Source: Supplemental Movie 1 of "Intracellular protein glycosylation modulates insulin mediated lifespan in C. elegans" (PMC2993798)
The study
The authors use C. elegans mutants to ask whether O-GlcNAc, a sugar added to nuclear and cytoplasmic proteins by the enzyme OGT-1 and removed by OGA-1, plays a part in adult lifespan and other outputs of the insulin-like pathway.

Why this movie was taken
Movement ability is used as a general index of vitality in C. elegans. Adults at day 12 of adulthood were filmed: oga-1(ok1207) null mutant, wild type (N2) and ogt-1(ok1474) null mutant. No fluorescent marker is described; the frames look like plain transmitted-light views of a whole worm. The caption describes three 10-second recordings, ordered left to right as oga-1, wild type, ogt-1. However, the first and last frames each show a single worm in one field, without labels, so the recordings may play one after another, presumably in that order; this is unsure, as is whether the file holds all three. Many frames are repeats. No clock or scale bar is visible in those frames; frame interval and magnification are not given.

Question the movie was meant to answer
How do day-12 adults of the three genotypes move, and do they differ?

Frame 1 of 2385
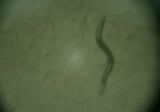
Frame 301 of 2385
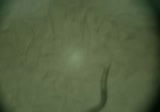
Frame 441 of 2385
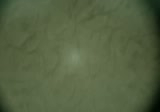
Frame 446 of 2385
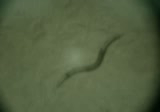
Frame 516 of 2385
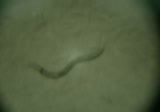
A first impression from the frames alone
Plate movement may have aroused the faster worms; the slow worm was left almost undisturbed. Seen: the lawn is moved in the first recording (about 341–446 and again around 516–541) and several times in the second (from about 1181), but stays still in the third until a slight movement at the very end. In the first recording the worm's pace is higher after the first plate shift (446–516) than before it. In the second, both worms move ahead more after the nudge near 1181–1186, and the long run after 1271 follows further shifts. Known: vibration and touch can arouse C. elegans and change its speed. Inference: handling may have inflated speed in two recordings. It cannot explain everything, because worms in the first two recordings already crawled faster than the third before any plate shift. Causality may also run the other way, since fast worms need recentring.

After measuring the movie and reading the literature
Dish handling does not explain the slow worm
The two faster worm recordings were moved by hand and the slow one almost not at all, but the faster worms were already faster before any visible dish movement, and their speed did not reliably rise after it.

The question was whether moving the dish roused the two faster worms and so exaggerated the slowness of the third. One part cannot be tested: the first handling in recording 1 has no usable aftermath, because the worm leaves view and the record jumps at 441-445. Handling before filming is also unseen.

The handling difference is real. Lawn registration gives about 166 px of dish movement in recording 1, 179 px in recording 2 and under 3 px, at the very end, in recording 3. Crawling was measured as sliding of the body midline along its own track, and separately from the body wave, which dish translation cannot alter. The two agree (r 0.97-0.99).

The main result is a comparison before any visible shift. All three worms in the faster recordings (3 of 3) already crawl at 0.16-0.24 body lengths per second, against roughly 0.04-0.05 for the one slow worm. The visible handling therefore does not account for the gap among these four animals. This meets the first reader's refutation test in part; wide-field repeats do not exist.

A time-locked rise was not found. Across seven worm-bout pairs speed rose in three and fell in four, mean +1.5 px/s against a matched sham range of -7.8 to +8.4; merging overlapping bouts gives two of five rising and p 0.33. One push at 1177-1189 was followed by a start in the lower worm, beginning at or just before the shift, and by slowing in the upper worm. Both worms of recording 2 were slower on average after the first shift than before.

Several measurements go the other way. Recording 1 averaged 29.5 px/s after handling and 15.9 before, although pace was already climbing before the first shift. The upper worm of recording 2 gained 16 px/s after 1273. With so few bouts an effect below about 8 px/s could be missed, so modest arousal is not excluded.

Recentring is a likely motive, but a head was close to the border at only three of eight shift onsets; this is inference. The cause of individual speed changes is untested.

The source paper reports slow ogt-1 adults; none of its six figures plots movement, and the text read mentions no dish movement. Arousal by taps is known (PMC6162336), and manual recentring is described in PMC4656132. Uncalibrated handling is a fair caution for a one- or two-worm movie, but the claim that it inflated speed here is not supported.

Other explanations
1. Visible handling creates most of the fast-slow gap: about 3%. For: asymmetric handling. Against: gap present before it in 3 of 3 faster worms.
2. Handling added a modest speed gain in some bouts, on top of an existing gap: about 30%, compatible with the main explanation. For: recording 1 average; rises after 1177 (lower worm) and 1273 (upper worm); taps are known to arouse (PMC6162336). Against: 4 of 7 pairs fall; p 0.33-0.39; both recording 2 worms average slower after the first shift; one push, opposite changes in two worms.
3. Unequal disturbance before filming: about 10%, cannot be tested here.
4. Dish drift misread as crawling: about 2%; body-wave speed, free of the lawn, agrees at r 0.97-0.99.
5. Another worm or omitted time at 441-445: about 40%; it undermines the before/after contrast in recording 1, not the pre-handling gap.

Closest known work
Nearest: PMC6162336 (opened at passages): taps raise forward speed for up to 120 s through FLP-20/FRPR-3. Same: mechanical disturbance and speed. Differs: calibrated taps, many animals; here uncalibrated pushes with no reliable rise. Nothing is left as new.
PMC4656132 (opened at passages): movie legends state that the plate was relocated to chase worms leaving the field. Same: manual recentring. Differs: no speed test around it in the text read.
PMC7053758 (opened at passages): spontaneous activity is a confounded readout, so post-stimulus activity is used. Same: stimulation state matters. Differs: blue light.
PMC8604358 (opened at passages): ogt-1 null L4 swimming similar to wild type or trending slower. Same: ogt-1 movement. Differs: young, liquid, different allele.
PMC2993798 (opened): source.
PMC3750945 (abstract opening only): tap-response review.

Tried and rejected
Registration limited to 6 px saturated and locked on static compression ghosts; replaced. First midline run printed nothing; redone (15, 16). First sham test was inflated by a spontaneous reversal; redone without it (26), then with matched durations and merged bouts (37). Shams overlap and come from few worms, so p values are rough; excluding the reversal narrows the sham range, which favours finding an effect. Tail-tip values at 1095-1135 and clipped head-tip values not used. Recording 3 pulse near 1900 is an outline error. Not tested: 345-445 (worm clipped, then out of view) and 473-481 (3 'before' samples; 38.7 to 32.2 px/s, a fall).

